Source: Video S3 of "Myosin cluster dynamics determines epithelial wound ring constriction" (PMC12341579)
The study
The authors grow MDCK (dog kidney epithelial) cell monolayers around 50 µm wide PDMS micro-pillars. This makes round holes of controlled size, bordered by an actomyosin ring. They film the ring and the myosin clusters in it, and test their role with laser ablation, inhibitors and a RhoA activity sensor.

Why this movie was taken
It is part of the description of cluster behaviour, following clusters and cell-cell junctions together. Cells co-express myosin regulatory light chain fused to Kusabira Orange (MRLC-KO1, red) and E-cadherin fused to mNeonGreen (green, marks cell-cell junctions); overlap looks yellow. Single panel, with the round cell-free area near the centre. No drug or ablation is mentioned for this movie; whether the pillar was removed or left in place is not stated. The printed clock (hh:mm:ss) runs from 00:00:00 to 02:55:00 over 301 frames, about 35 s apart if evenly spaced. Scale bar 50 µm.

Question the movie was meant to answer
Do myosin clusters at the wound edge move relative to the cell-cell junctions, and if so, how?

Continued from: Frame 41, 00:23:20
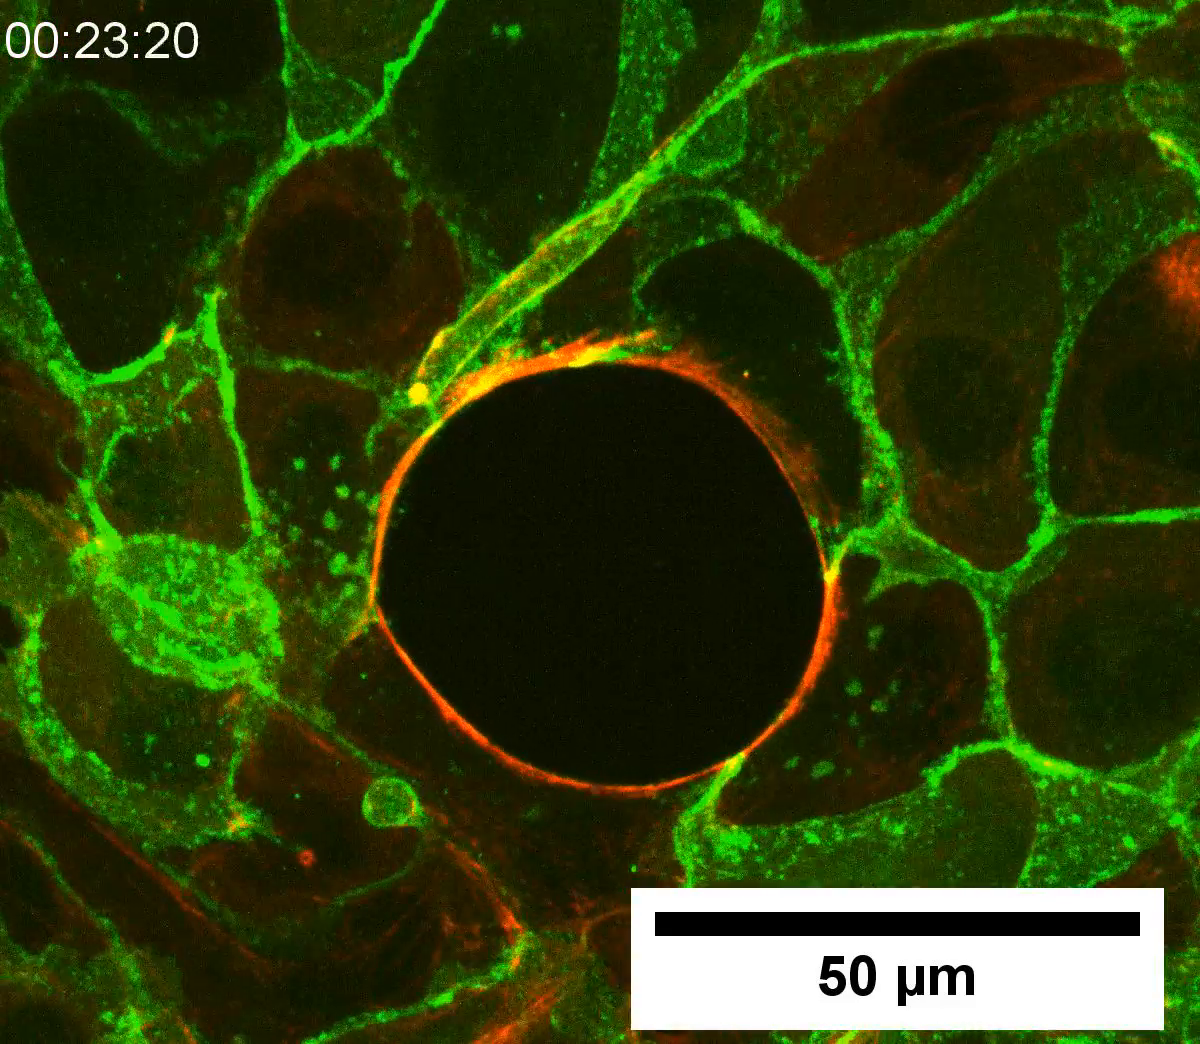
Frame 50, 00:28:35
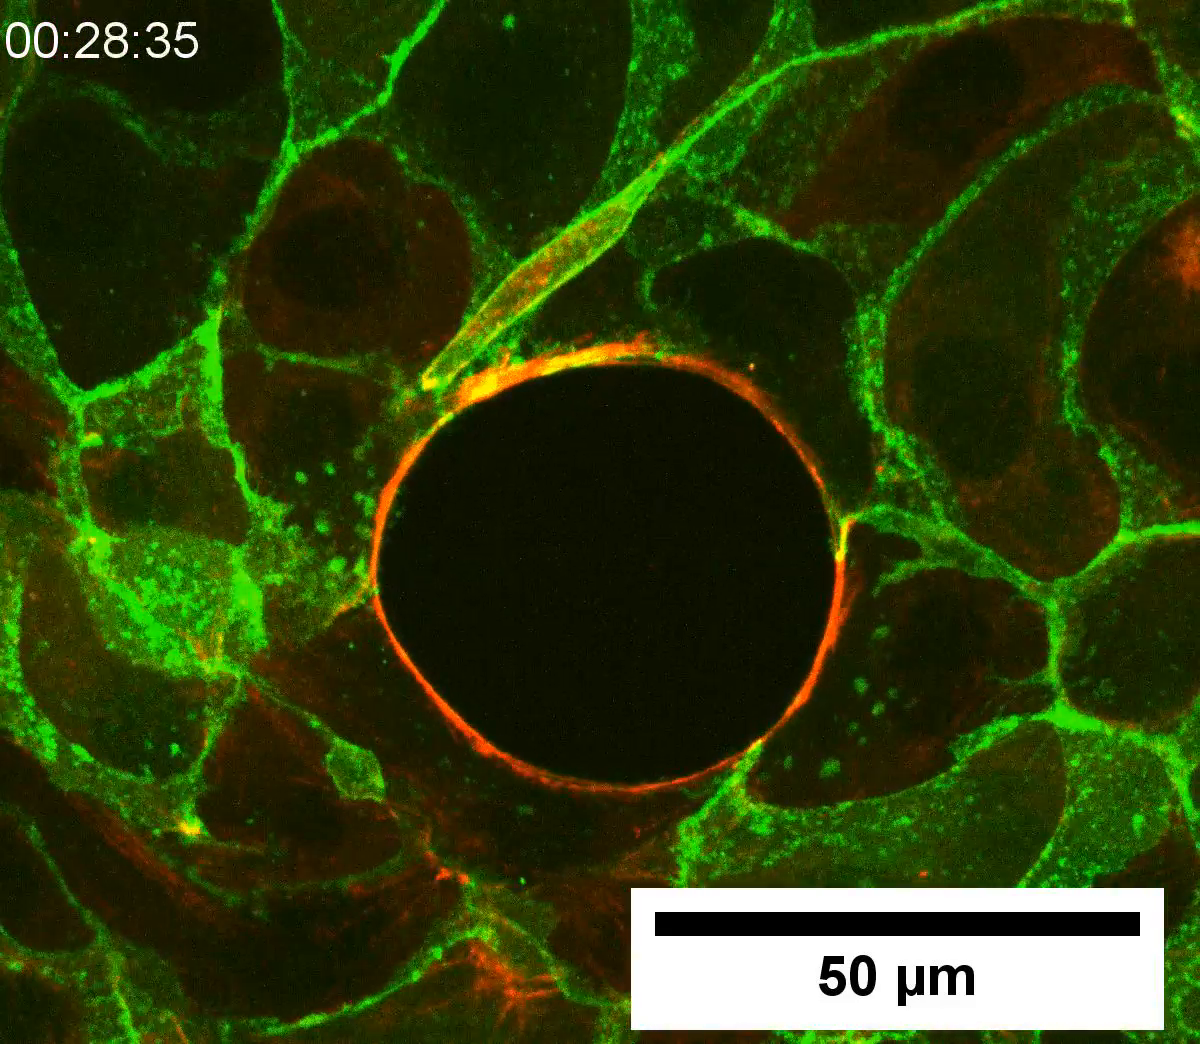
The neighbouring tissue now appears to be pulling the ring sideways while the ring cells keep redistributing margin length. Right of the hole, multicellular contacts move away by about 6-8 µm, but the margin yields only about 1 µm, so the cell between them widens. The cells behind the lower-left notch also draw back, and their E-cadherin loop is drawn out into a spindle. The hole becomes slightly wider, consistent with pulling from both sides, although active spreading of the right-hand cell could contribute.

The junctions themselves slide along the edge. The right-hand junction and the next one below it shift upward by about 2-4 µm, while the notch climbs another 2 µm, lengthening the lower segments and shortening the upper-right one. Around the right-hand junction, the myosin-E-cadherin overlap shifts with it as a streak, so this myosin travels with its junction or is re-recruited there.

At the top, the bright E-cadherin contact slides about 4 µm counterclockwise along the margin, with the densest myosin of the band shifting the same way, toward the upper-left accumulation. The upper-left contact edges about 1 µm clockwise, so the segment between these two contacts is shortening, probably by contraction. The upper-right fan narrows while stress fibres elsewhere persist, making real compaction likelier than before.

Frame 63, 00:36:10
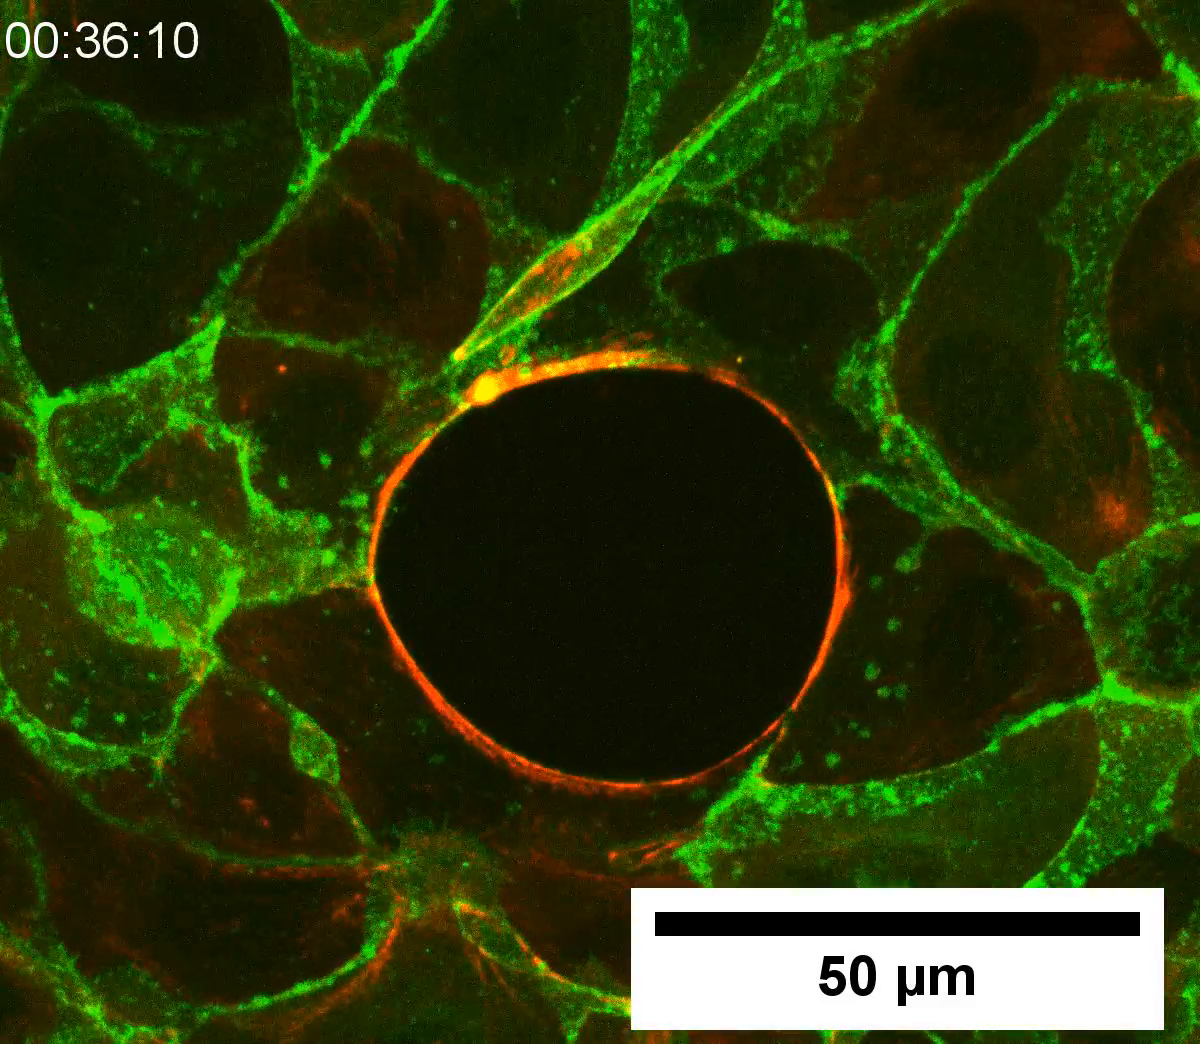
The neighbours are still stretching the tissue around the hole, and ring junctions and dense myosin II are no longer moving together everywhere. Right of the hole, multicellular contacts withdraw another 4-5 µm while the margin yields less than 1 µm, so the cell between them widens again. The hole is slightly wider and flatter, but not clearly closing.

The right-hand junction slides up the margin by about 2-4 µm and its E-cadherin-myosin streak thins. The thickest myosin in the cell below stays nearly in place, so a thinner stretch separates them. This tempers my view that this myosin travels with its junction: some stays behind, or the segment is lengthening between them. The next junction down also climbs as its E-cadherin-rich base lags, drawing the contact into a thin strand.

At the upper left, myosin and E-cadherin condense into a compact cluster that moves less than 0.5 µm while contacts close on it from both sides. The top E-cadherin contact slides another 3 µm counterclockwise toward it and the upper-left contact about 2 µm clockwise. The cluster therefore moves relative to both junctions because they move, and shortening of the cortex between them probably feeds it. The E-cadherin-lined strip behind it pulls back about 4 µm. The lower-left notch has stalled, and the contact behind it straightens, probably under tension.

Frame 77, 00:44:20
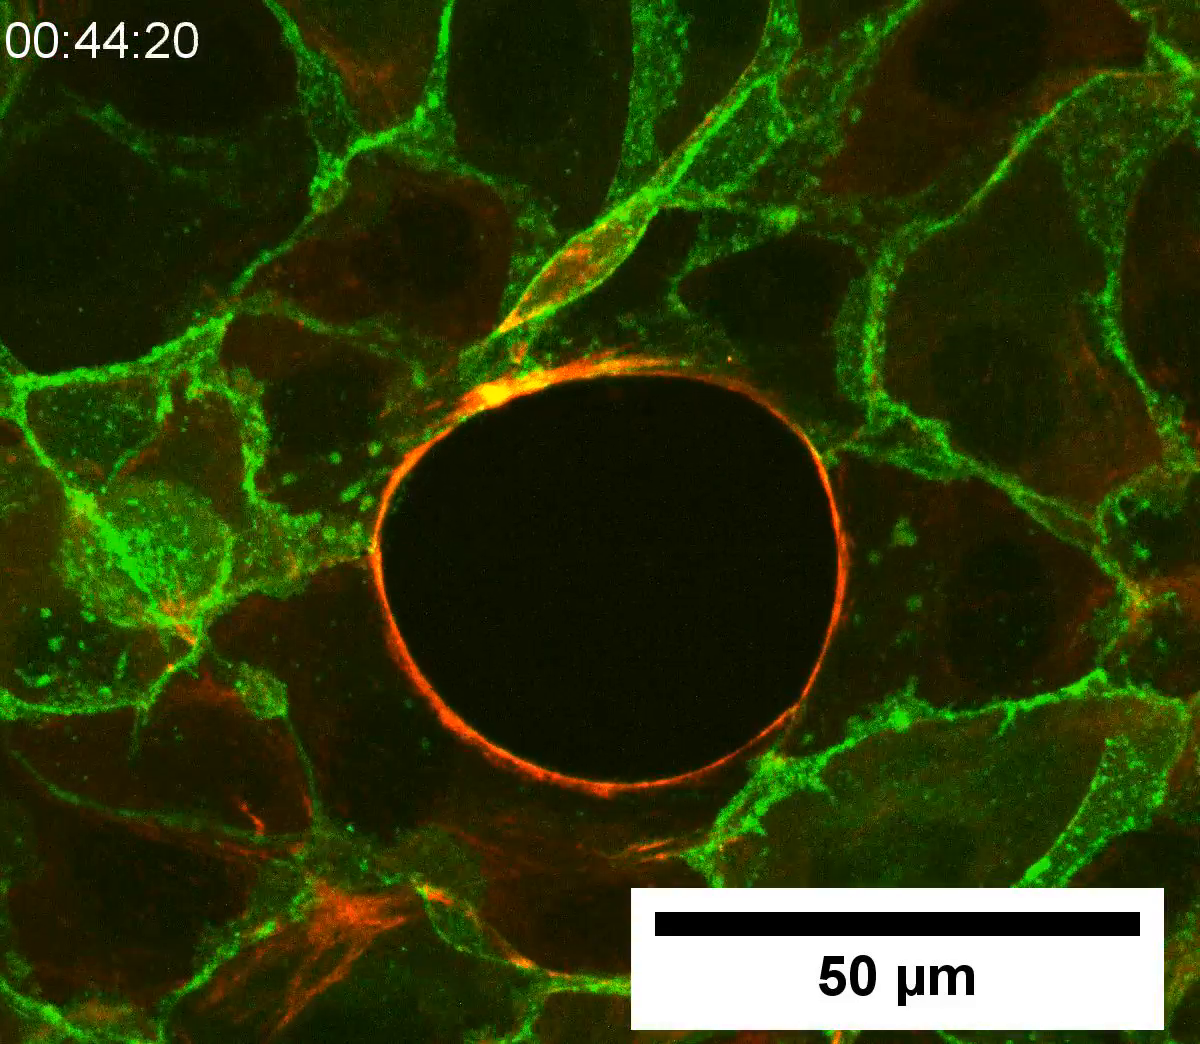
The ring is nearly holding its size while junctions keep sliding along it, and the cells behind it also move widely. The hole's dimensions barely change, but the left-hand notch resumes its climb by about 3 µm and the right-hand junction slides up a similar distance. The thickest myosin II below that junction stays nearly in place, favouring junction movement past or away from it over shared transport.

At the upper left, the segment feeding the cluster is collapsing into it. The upper-left contact reaches the cluster, and from about 00:38 a second E-cadherin-rich stretch of the top margin, with dense myosin, sweeps about 7 µm counterclockwise and nearly joins it. The cluster shifts clockwise by only about 1 µm and becomes less compact late on, so neighbouring contacts are being drawn to it. The E-cadherin-lined strip draws back another 5 µm without taking the cluster along.

The neighbours are not just pulling outward. The lower-right cell pushes its ruffled, E-cadherin-rich border several micrometres into the right-hand ring cell, probably by protrusion. Elsewhere, myosin gathers into a fibrous fan below the hole as a nearby contact withdraws, and late at the far-right contact as it buckles outward, suggesting local contractile bursts.

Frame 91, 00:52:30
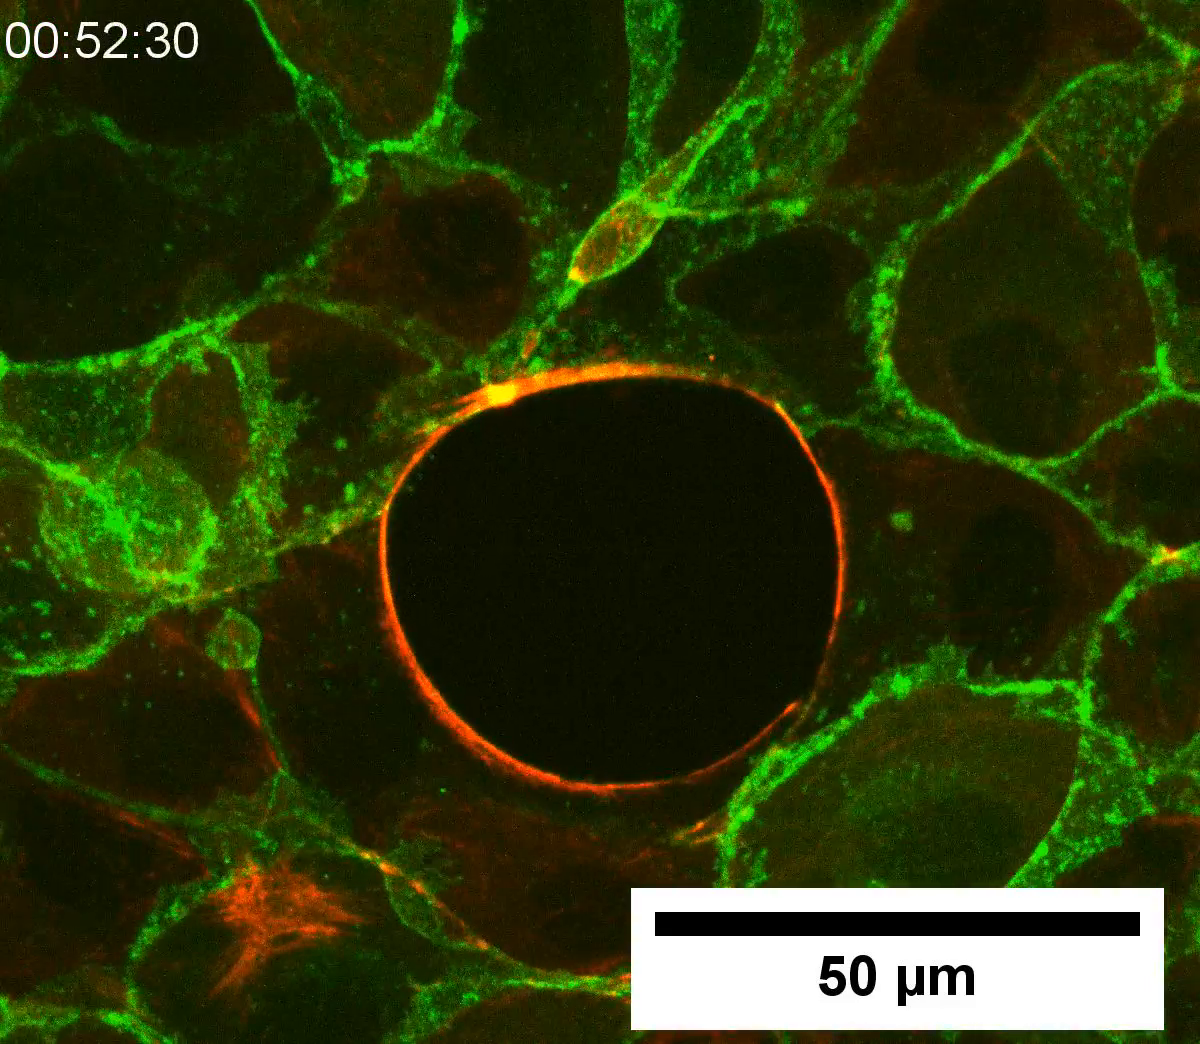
The ring is holding its size while the left-hand and right-hand junctions climb toward the top, about 4 µm and 5-6 µm along the edge, so the margin between them shortens as myosin II there forms a dense, E-cadherin-overlapping band. Compaction probably contributes, though recruitment could too.

The compact upper-left cluster moves less than 1 µm while the left-hand junction approaches it, so their relative movement comes mainly from the junction. The E-cadherin-lined strip nearby withdraws another 8-9 µm, leaving a thin strand to the ring. Losing this broad contact neither dragged the cluster away nor dispersed it.

At the lower right, the bottom segment now ends in a small inward step beside a thin, myosin-poor stretch, suggesting overlapping or poorly aligned segments, without rupture or recoil.

Behind the left-hand junction, the neighbour's tip retracts and its border straightens as a myosin band forms, then fades, consistent with transient contraction. The fan below instead persists, condensing into a star and shifting several micrometres away from the hole, so "burst" was too brief a description for it.

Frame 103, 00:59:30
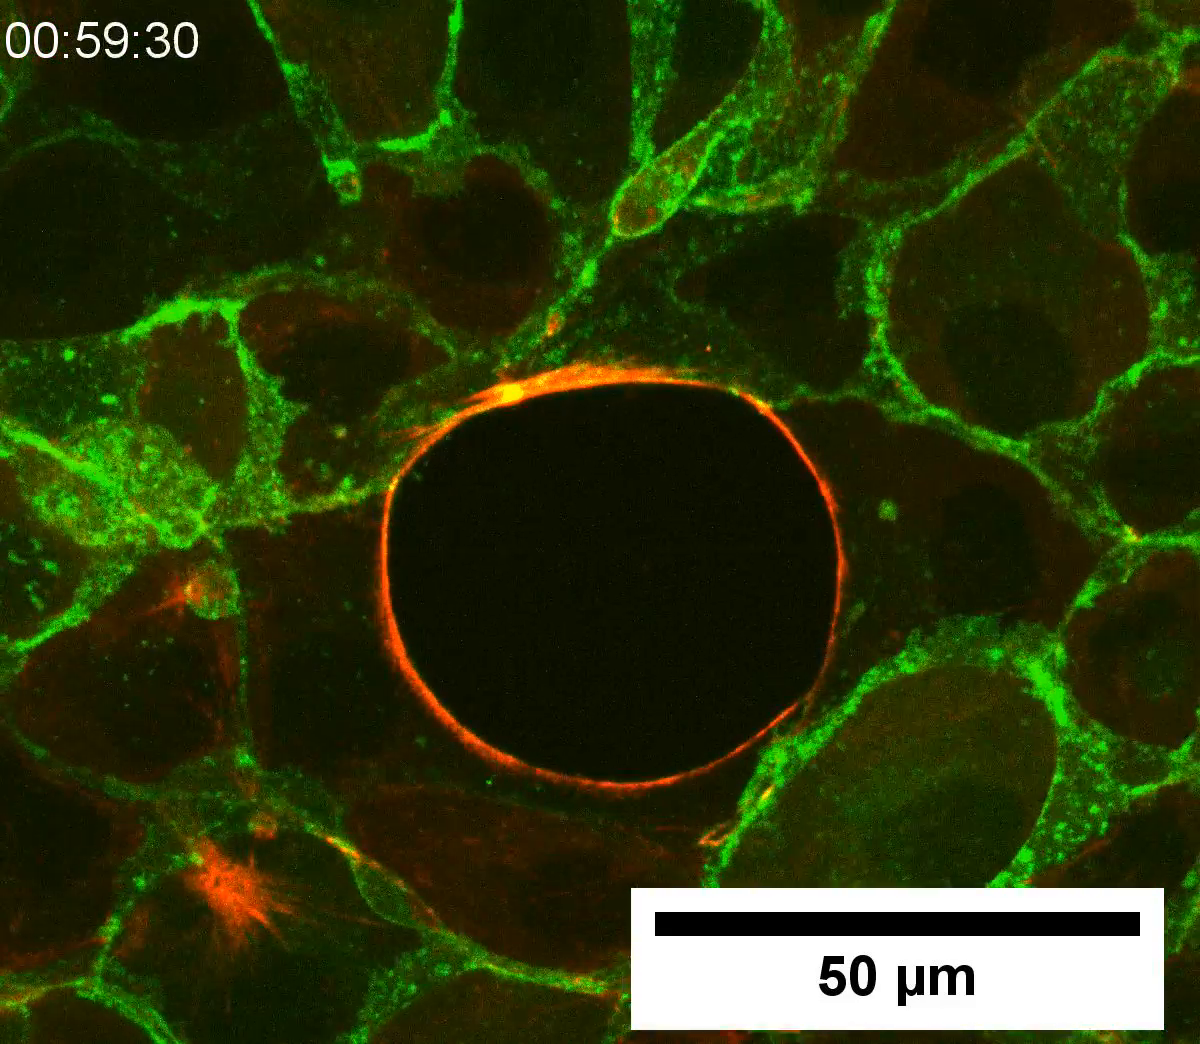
The ring cells are still gathering margin toward the top. The left-hand junction climbs about 3 µm and the right-hand one about 2 µm, while the myosin II band between them thickens and the top margin flattens, moving about 1 µm inward. This fits contraction of these segments, though a small focal shift could contribute. The upper-left cluster moves only about 1 µm clockwise, so the left-hand junction keeps gaining on it. The nearby E-cadherin-lined strip withdraws another 6 µm, again without dragging the cluster back.

The bottom segment's step smooths out, so the ring realigned there rather than parting.

Behind the ring, the far-right contact returns about 4 µm toward the hole as its myosin fades, supporting a transient contraction. The lower-left star condenses into an aster and shifts about 4 µm further away. The E-cadherin loop moves 5 µm toward the rounded cell as myosin gathers beside it, probably pulling it.

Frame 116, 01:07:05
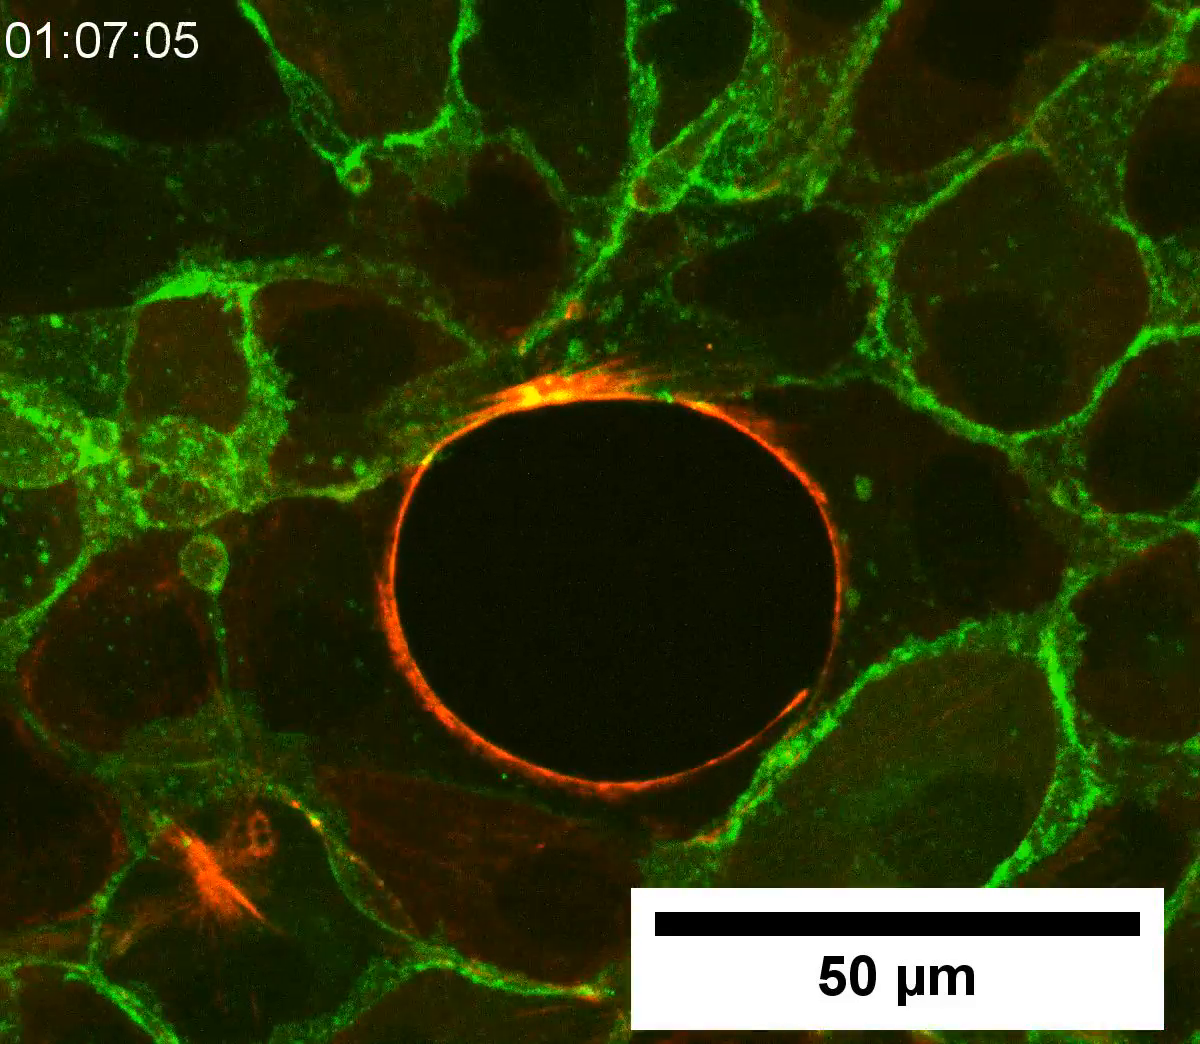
The top of the ring is contracting as its junctions converge on the upper-left myosin cluster. The left-hand junction climbs about 4-5 µm and the right-hand one slides about 7 µm toward it, while the top margin moves roughly 1.5 µm inward and myosin II thickens into a splayed, fibrous band. The cluster itself moves only about 2 µm clockwise, evenly through the interval, so both junctions gain on it. Shrinking cortex on either side would explain this; no crossing is visible yet.

At the lower right, the bottom segment's end juts into the hole beside the thin stretch, so the realignment I described earlier was temporary.

Behind the ring, the rounded cell's E-cadherin-rich area resolves into two lobes, with myosin briefly between them. This may be cytokinesis, but overlapping neighbours contracting locally could look similar. Myosin beside the loop fades, and the lower-left aster narrows into a bundle.

